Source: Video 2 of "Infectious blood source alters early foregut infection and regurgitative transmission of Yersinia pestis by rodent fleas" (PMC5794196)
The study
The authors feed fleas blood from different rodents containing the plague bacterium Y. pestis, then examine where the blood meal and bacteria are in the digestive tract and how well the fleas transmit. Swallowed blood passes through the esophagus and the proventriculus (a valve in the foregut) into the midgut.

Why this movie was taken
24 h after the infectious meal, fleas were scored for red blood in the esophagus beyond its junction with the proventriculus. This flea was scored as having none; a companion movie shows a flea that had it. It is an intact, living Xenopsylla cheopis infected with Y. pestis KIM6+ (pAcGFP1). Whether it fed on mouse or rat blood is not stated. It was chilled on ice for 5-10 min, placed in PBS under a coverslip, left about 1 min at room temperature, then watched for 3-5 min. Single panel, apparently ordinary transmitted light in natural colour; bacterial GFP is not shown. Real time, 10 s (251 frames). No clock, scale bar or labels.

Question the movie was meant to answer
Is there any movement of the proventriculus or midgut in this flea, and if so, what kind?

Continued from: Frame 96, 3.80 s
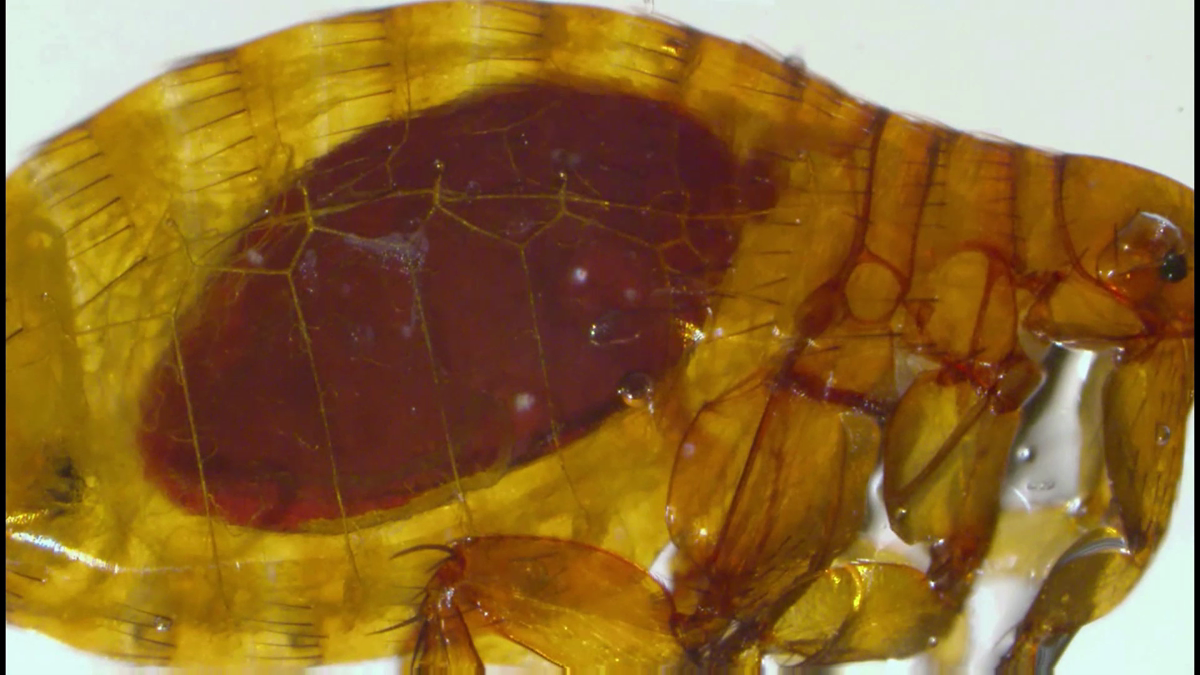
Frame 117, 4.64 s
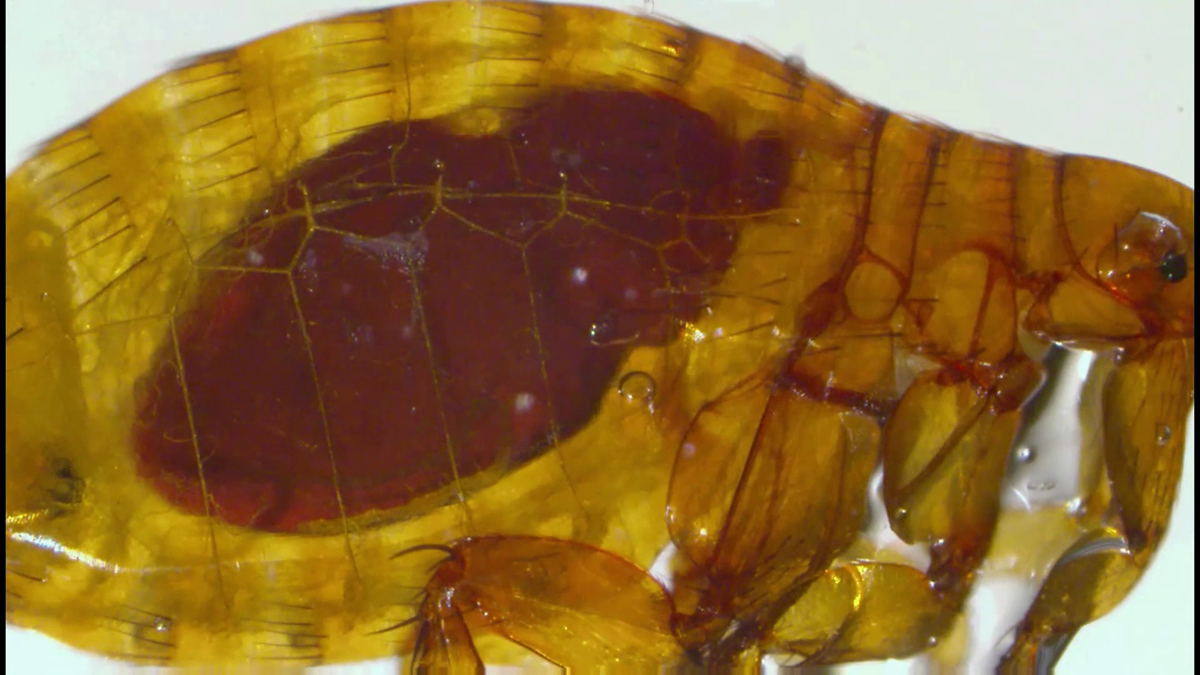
The midgut has ended its rest with a second tailward peristaltic wave, again starting near the valve end. A shallow dip appears in the upper wall behind the front lobe by about 4.08 s, then deepens and moves back by roughly a sixth of the blood mass's length. The lower front wall draws in from about 4.36 s, forming a sharp notch by 4.48-4.64 s, so the circular muscle is probably tightening as a ring. This time no opposing ring arises at the tail: the rear wall only edges tailward while the front chamber rounds out, consistent with a leaky squeeze that displaces blood both ways. The two ends of the gut therefore need not fire together.

The first tailward wave's indentation was noted at 1.28 s, suggesting an interval near 3 s, though two waves cannot establish a rhythm.

The front lobe keeps its own beat, forming knobs near 4.08 and 4.48 s, close to the earlier period. This supports faster local pulsing alongside the slow wave. No red column enters the thorax.

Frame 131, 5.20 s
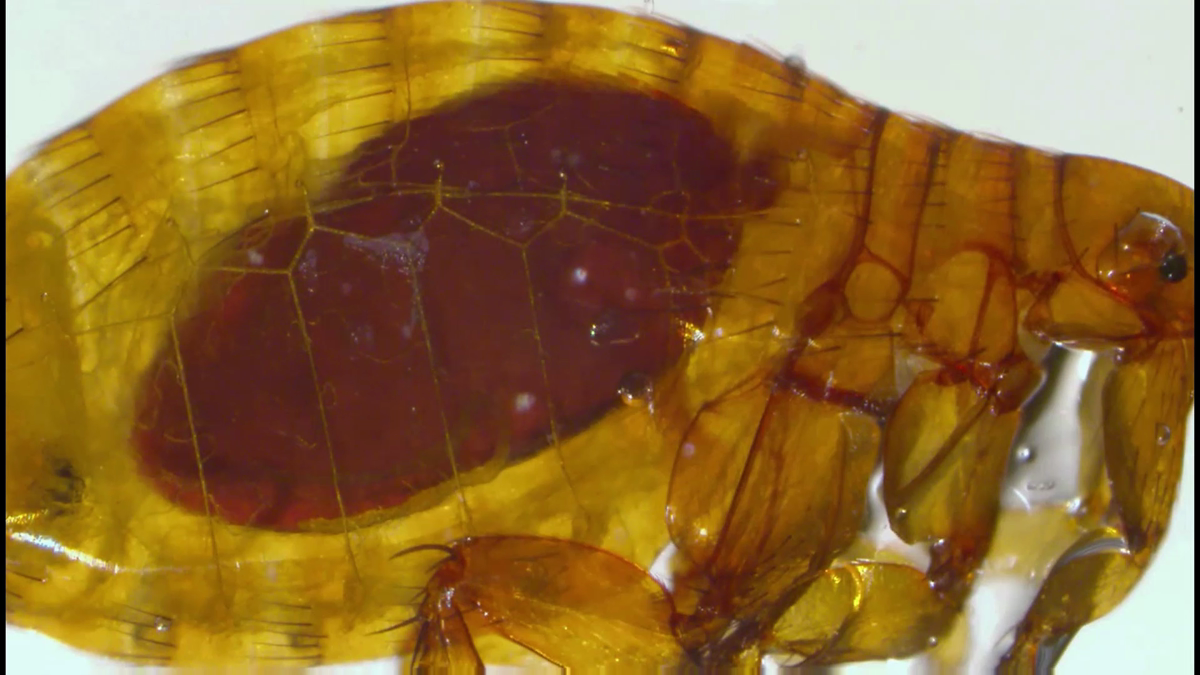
The second peristaltic wave is sweeping tailward along the midgut. The step in the upper wall shifts back by roughly a quarter of the blood mass's length in 0.56 s, a pace close to the first wave's. Behind the ring, on the head side, the circular muscle is probably relaxing: the front chamber swells upward and downward, and blood refills the segment that was just squeezed.

The lower notch also moves back at first, but it shallows and is nearly gone by about 5.0 s, while the upper step persists. The squeeze is therefore uneven around the gut, or its lower side relaxes sooner. The rear wall barely moves and no distinct pouch forms, so much of the displaced blood probably slips forward through the open lumen. This again fits churning.

The front lobe tapers to a cone by 4.84 s, rounds into a knob near 4.92-5.00 s, then shrinks by 5.20 s, keeping its roughly 0.44 s beat as the wave passes. No red column enters the thorax.

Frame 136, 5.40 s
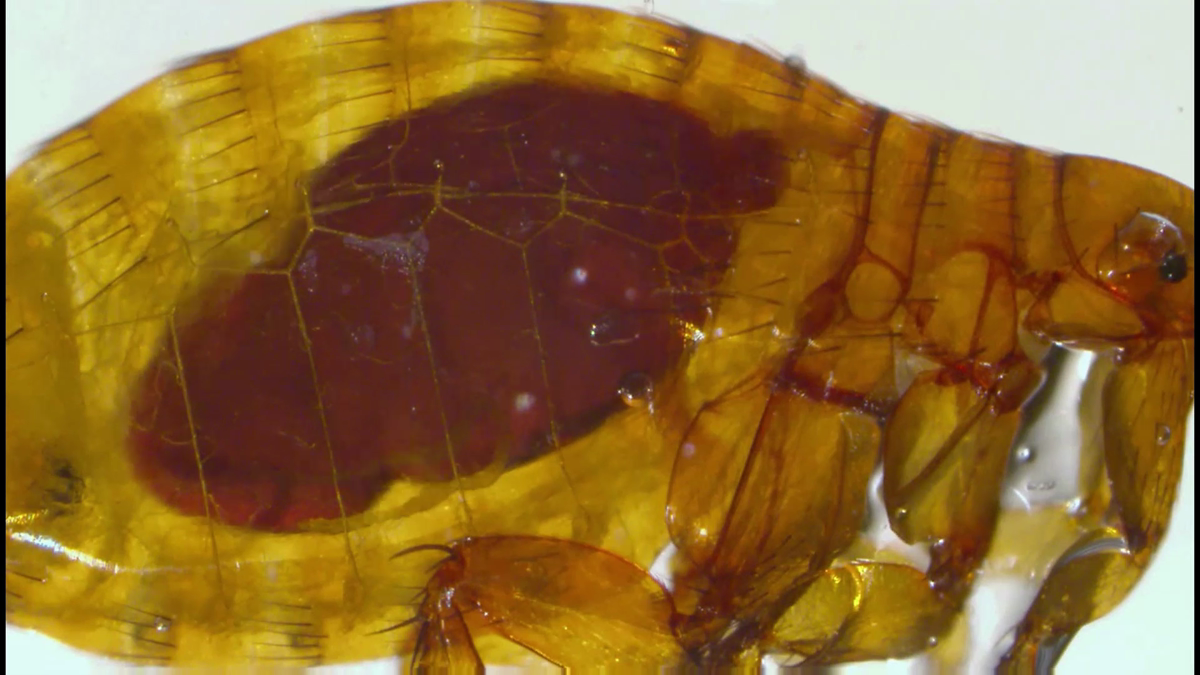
The second tailward peristaltic wave is tightening around the rear half of the midgut and pushing blood into a tail pouch. From about 5.28 s the lower wall draws inward, forming a clear notch by 5.36-5.40 s, well behind where the earlier lower notch faded. The upper step moves slightly farther back, and the wall behind it sinks inward. The circular muscle is therefore probably shortening on both sides of the gut, while the rear wall bulges slightly tailward as it takes up displaced blood. This corrects my last note: the lower side had not finished contracting, and a rear pouch does form. It lies ahead of a tailward ring, whereas the first rear pouch refilled behind a headward one.

The front lobe refills meanwhile, going from a faint stub through a cone at 5.28 s to a necked knob by 5.40 s, on its usual beat. Its filling coincides with the rear squeeze, but the steady timing points to its own rhythm. No red column enters the thorax.

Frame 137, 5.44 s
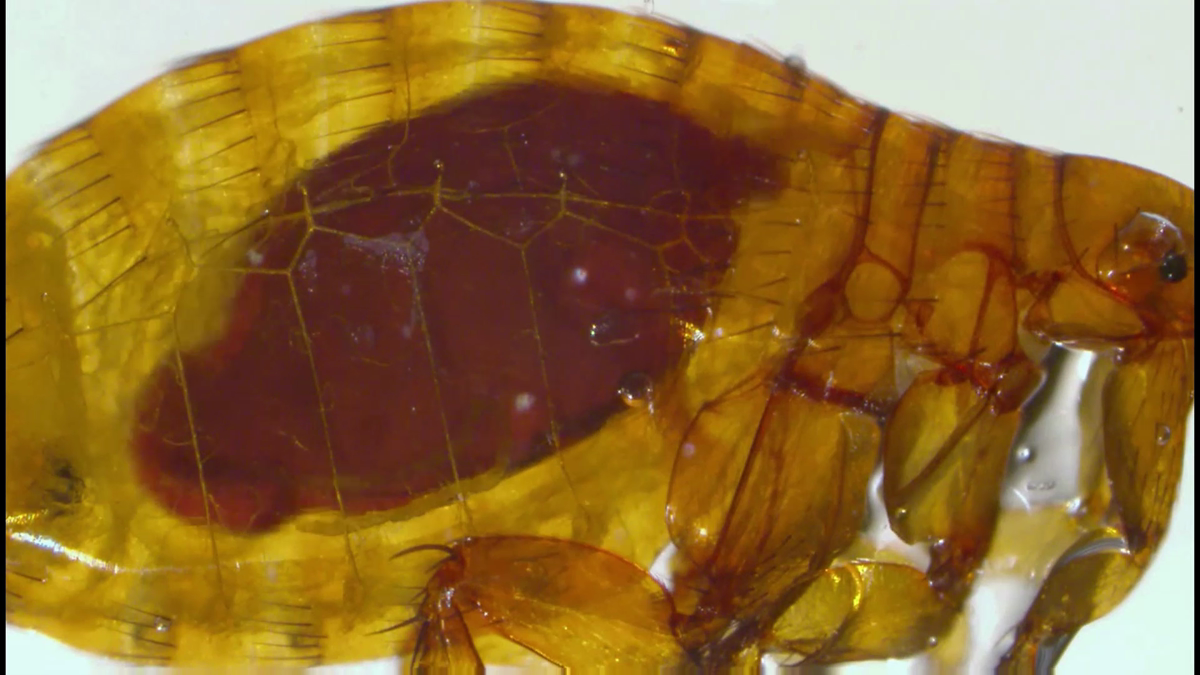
The second tailward ring now lies close to the tail, gripping the neck of a smaller rear pouch while the segment it has left refills. The upper step has moved back by roughly a fifth of the blood mass's length and the lower notch by about a sixth, so both sides of the ring are still travelling together. On the head side, the wall bulges outward where it was indented. The new blood there shows as a thin red margin, as expected of a shallow layer in relaxing gut. The rear wall barely moves although the pouch shortens, so some blood probably slips forward through the ring.

At the earlier pace the ring would need about 0.4-0.5 s for this distance, so missing frames are more likely than a sudden fast contraction, as is also true of the jump at 0.08 s. The front lobe agrees: it has stepped back from a filling knob to a cone slightly earlier in its cycle. If its beat of about 0.45 s held, nearly one whole cycle, roughly 0.37 s, has been lost. Both clocks therefore give a similar gap, and neither need have changed speed. No red column enters the thorax.

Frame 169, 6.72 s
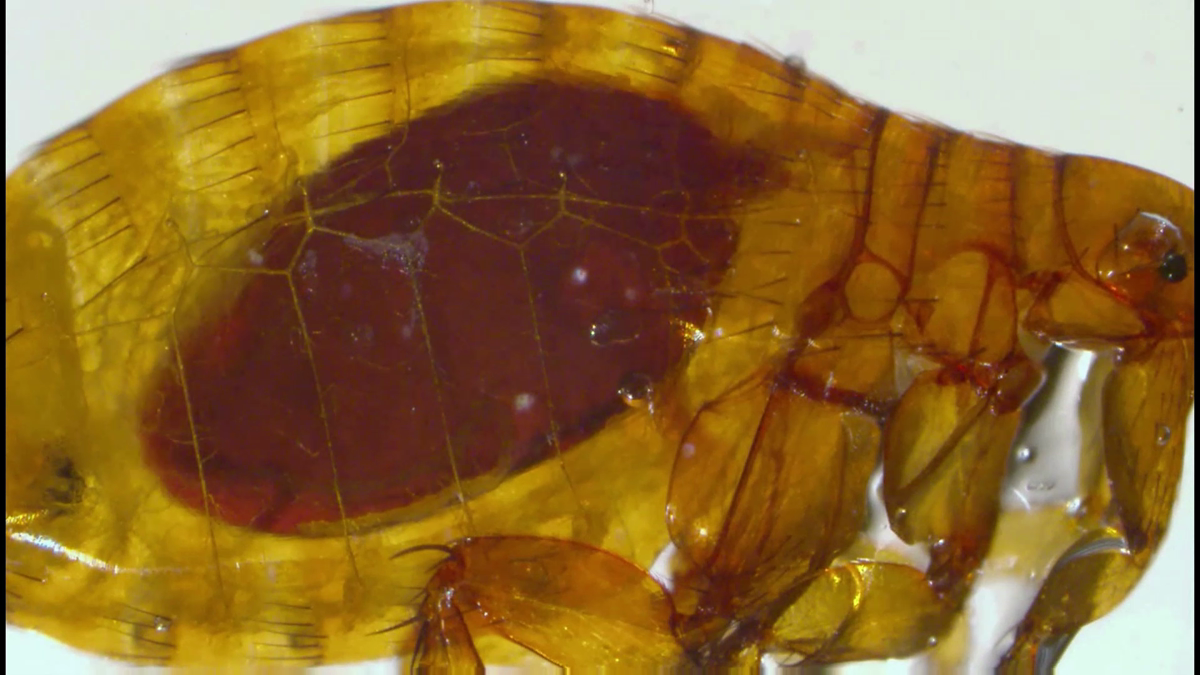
The second tailward wave runs right to the tail end of the midgut, then the gut relaxes. As the ring closes on the rear pouch, the pouch shrinks by 5.64 s and is only a small red nipple at the rear corner by 5.88 s, while the wall on its head side bulges out and refills. Circular muscle is probably squeezing the last segment and forcing most of its blood forward through the open lumen. The nipple then flattens, and from about 6.28 s the rear is a smooth, rounded sac again.

The first tailward ring met a headward ring and vanished partway, whereas this one travels unopposed, so these waves can cover the whole midgut when nothing meets them. Even so, no blood visibly passes beyond the nipple toward the hindgut, so churning remains the better reading.

The front lobe forms knobs near 5.64, 6.08 and 6.52 s, with cones between. Its beat of about 0.45 s is the same during the squeeze and the rest, which supports an independent rhythm. No red column enters the thorax.

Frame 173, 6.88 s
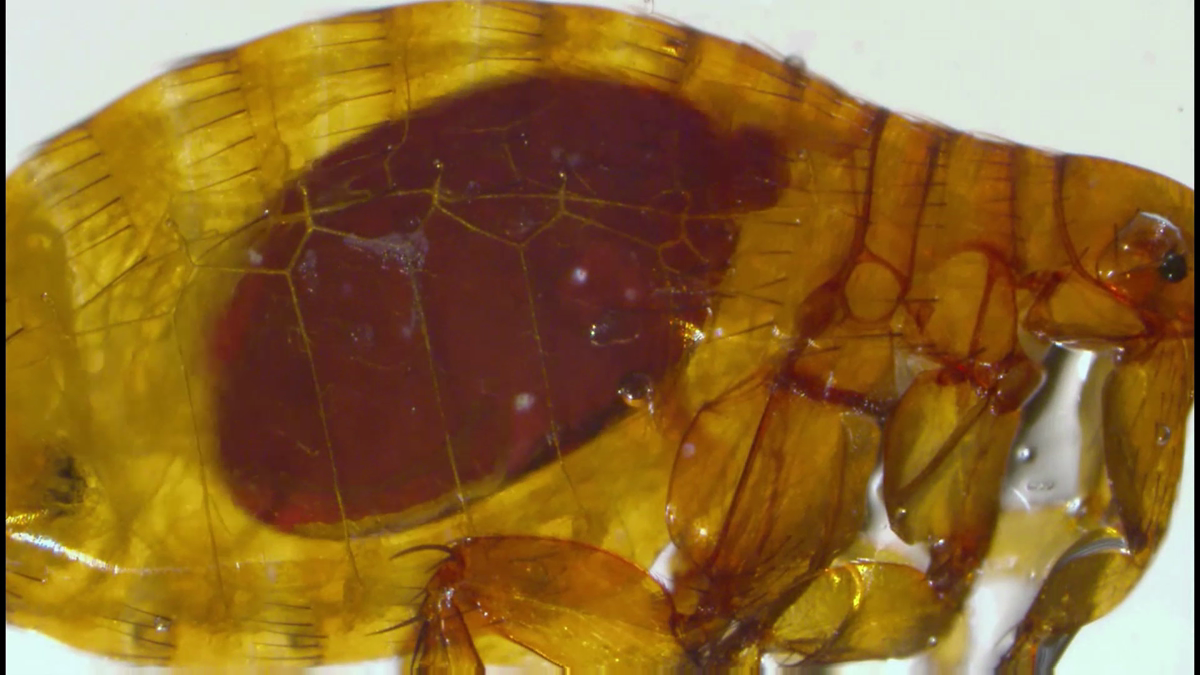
The rear midgut contracts quickly, without forming a ring, and pushes blood toward the head. The rear wall draws forward by roughly a ninth of the blood mass's length in 0.16 s. It starts slowly and speeds up, sliding past the rearmost trachea, which stays in place. The sac becomes shorter and blunter without a travelling notch, so longitudinal muscle is probably shortening along with the rear circular muscle. This is faster than the travelling rings and differs from the headward ring near 1.3-2.2 s, which kept a notch and left a refilled pouch behind it.

The sac is coming to resemble its shape at 0.08 s, but here its course is visible over several frames. That supports a real, fast movement, and the single-frame jump then probably reflects missing frames.

The front lobe stays a cone through 6.84 s, then is a dark, necked knob by 6.88 s, filling about 0.46 s after it last filled. It is on its usual beat, so pressure from the squeeze is not needed to explain the filling. No red column enters the thorax, even as blood is driven toward the valve.

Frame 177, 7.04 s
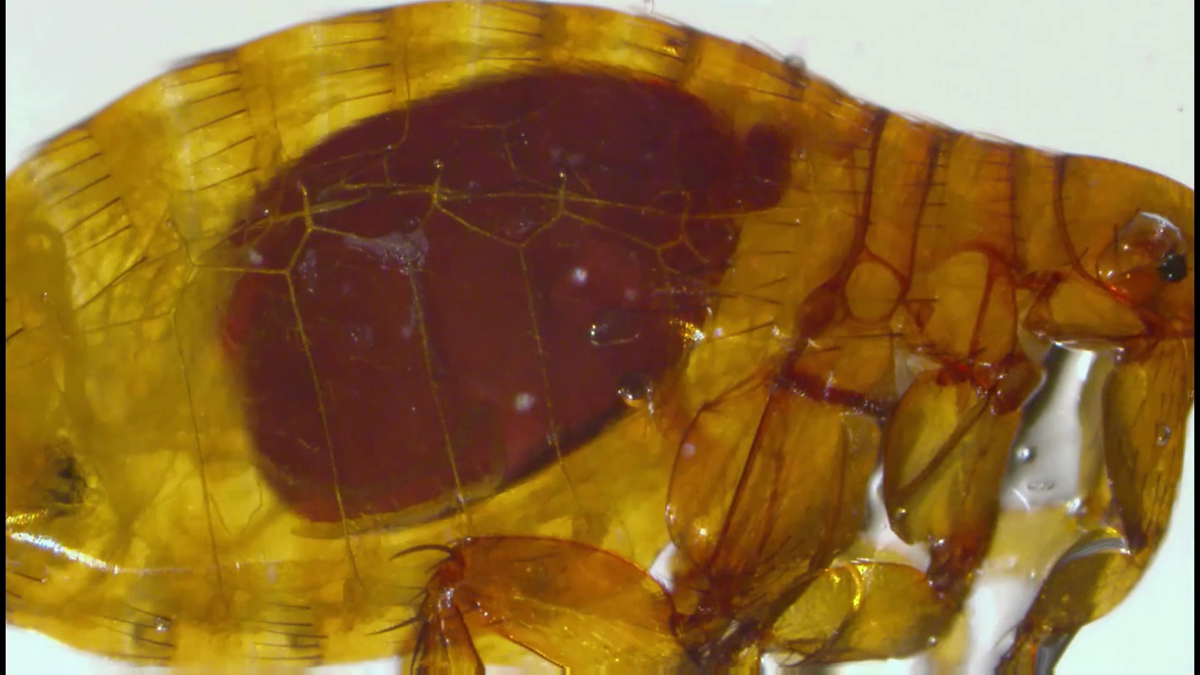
The rear midgut is still contracting and pushing blood toward the head. Its wall draws forward by roughly another twentieth of the blood mass's length, mostly along the lower half, where the corner pulls in and the thin red lower rim darkens as blood packs deeper. Over the same 0.16 s the upper rear margin bulges outward, so this part of the wall is probably less contracted and is stretched by displaced blood. The front chamber also swells slightly upward. No ring forms, so this remains a broad squeeze, probably using longitudinal and circular muscle together.

The sac has the same rounded form as at 0.08 s but is shorter still, its rear wall drawn farther forward. The frame at 0.08 s therefore probably caught a similar squeeze short of its peak, already relaxing since the wall then moved back, with the contraction itself lost in the missing frames.

The front lobe stays a full, dark knob throughout, its neck becoming sharper. Pressure from behind may be keeping it filled, or the neck may be tightening around it, as on its other beats. Its tip hardly advances and no red column enters the thorax, so even this forward push produces no visible reflux.

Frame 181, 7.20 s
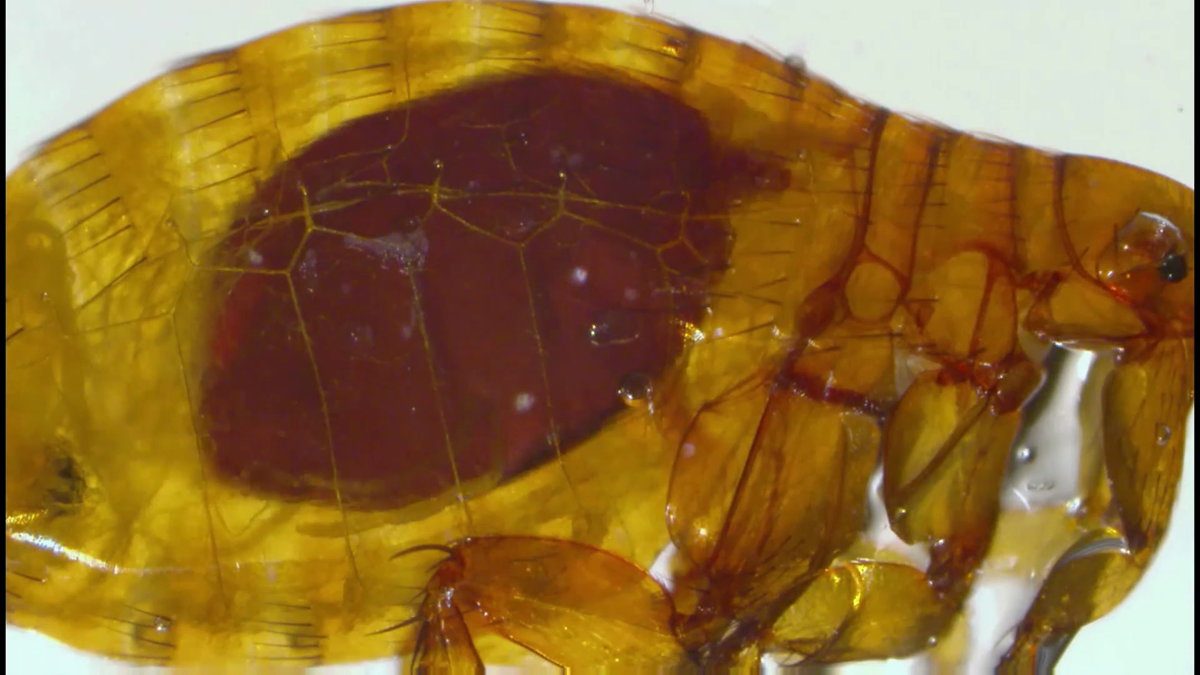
The rear midgut is relaxing and refilling, so the forward squeeze has reversed and blood is probably flowing back toward the tail. After the wall holds its most forward position until about 7.08 s, the lower rear wall moves tailward by roughly a fourteenth of the blood mass's length by 7.20 s. The lower corner swells into a blunt bulge while the underside draws up slightly, and the thin red strip on the rear wall lengthens as blood spreads into a shallower layer. Relaxing longitudinal muscle could produce this, although some circular contraction along the underside may be helping to push blood rearward.

The front lobe stays a knob until about 7.08 s, then collapses to a narrow cone with its tip almost in place. Its neck again narrows first, and the knob lasts about as long as on other beats, so the squeeze behind it has not visibly changed its cycle.

The sac now closely matches its shape at 0.08 s, which was also followed by a tailward return. Squeeze and rebound therefore probably form a recurring pattern. No red column enters the thorax.

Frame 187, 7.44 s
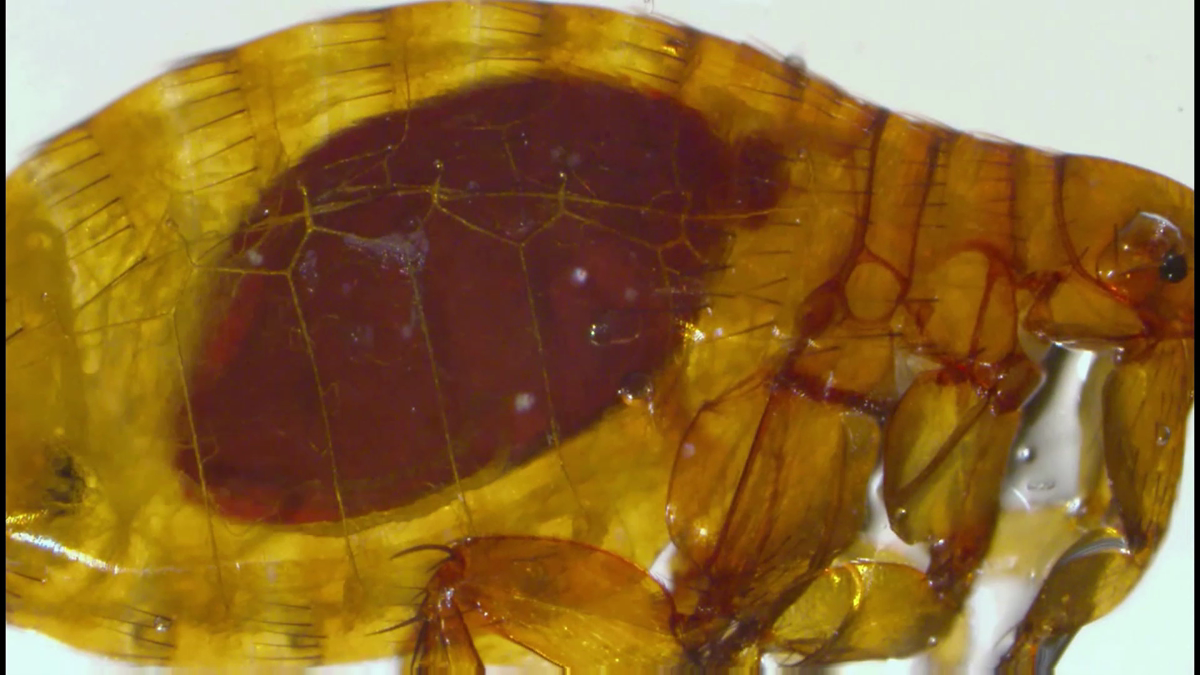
The rear midgut is still relaxing and refilling after its forward squeeze, but the rebound is slowing. The lower rear wall moves tailward by about a twentieth of the blood mass's length in 0.24 s, compared with roughly a fourteenth in little more than 0.1 s before. The lower corner also sags toward the belly and slides past the rearmost trachea, while a red rim reappears along its lower edge as blood spreads into a shallower layer. The upper wall flattens slightly, so blood is probably settling from the bulging upper part into this slack corner. No ring forms, and the slowing fits relaxation nearing its end.

The front lobe refills at the same time, from a narrow cone at 7.20 s to a full, necked knob by 7.40-7.44 s, on its usual beat. It now fills while the rear is expanding rather than squeezing, so pressure from the rear is not required and a local rhythm is more likely. No red column enters the thorax.

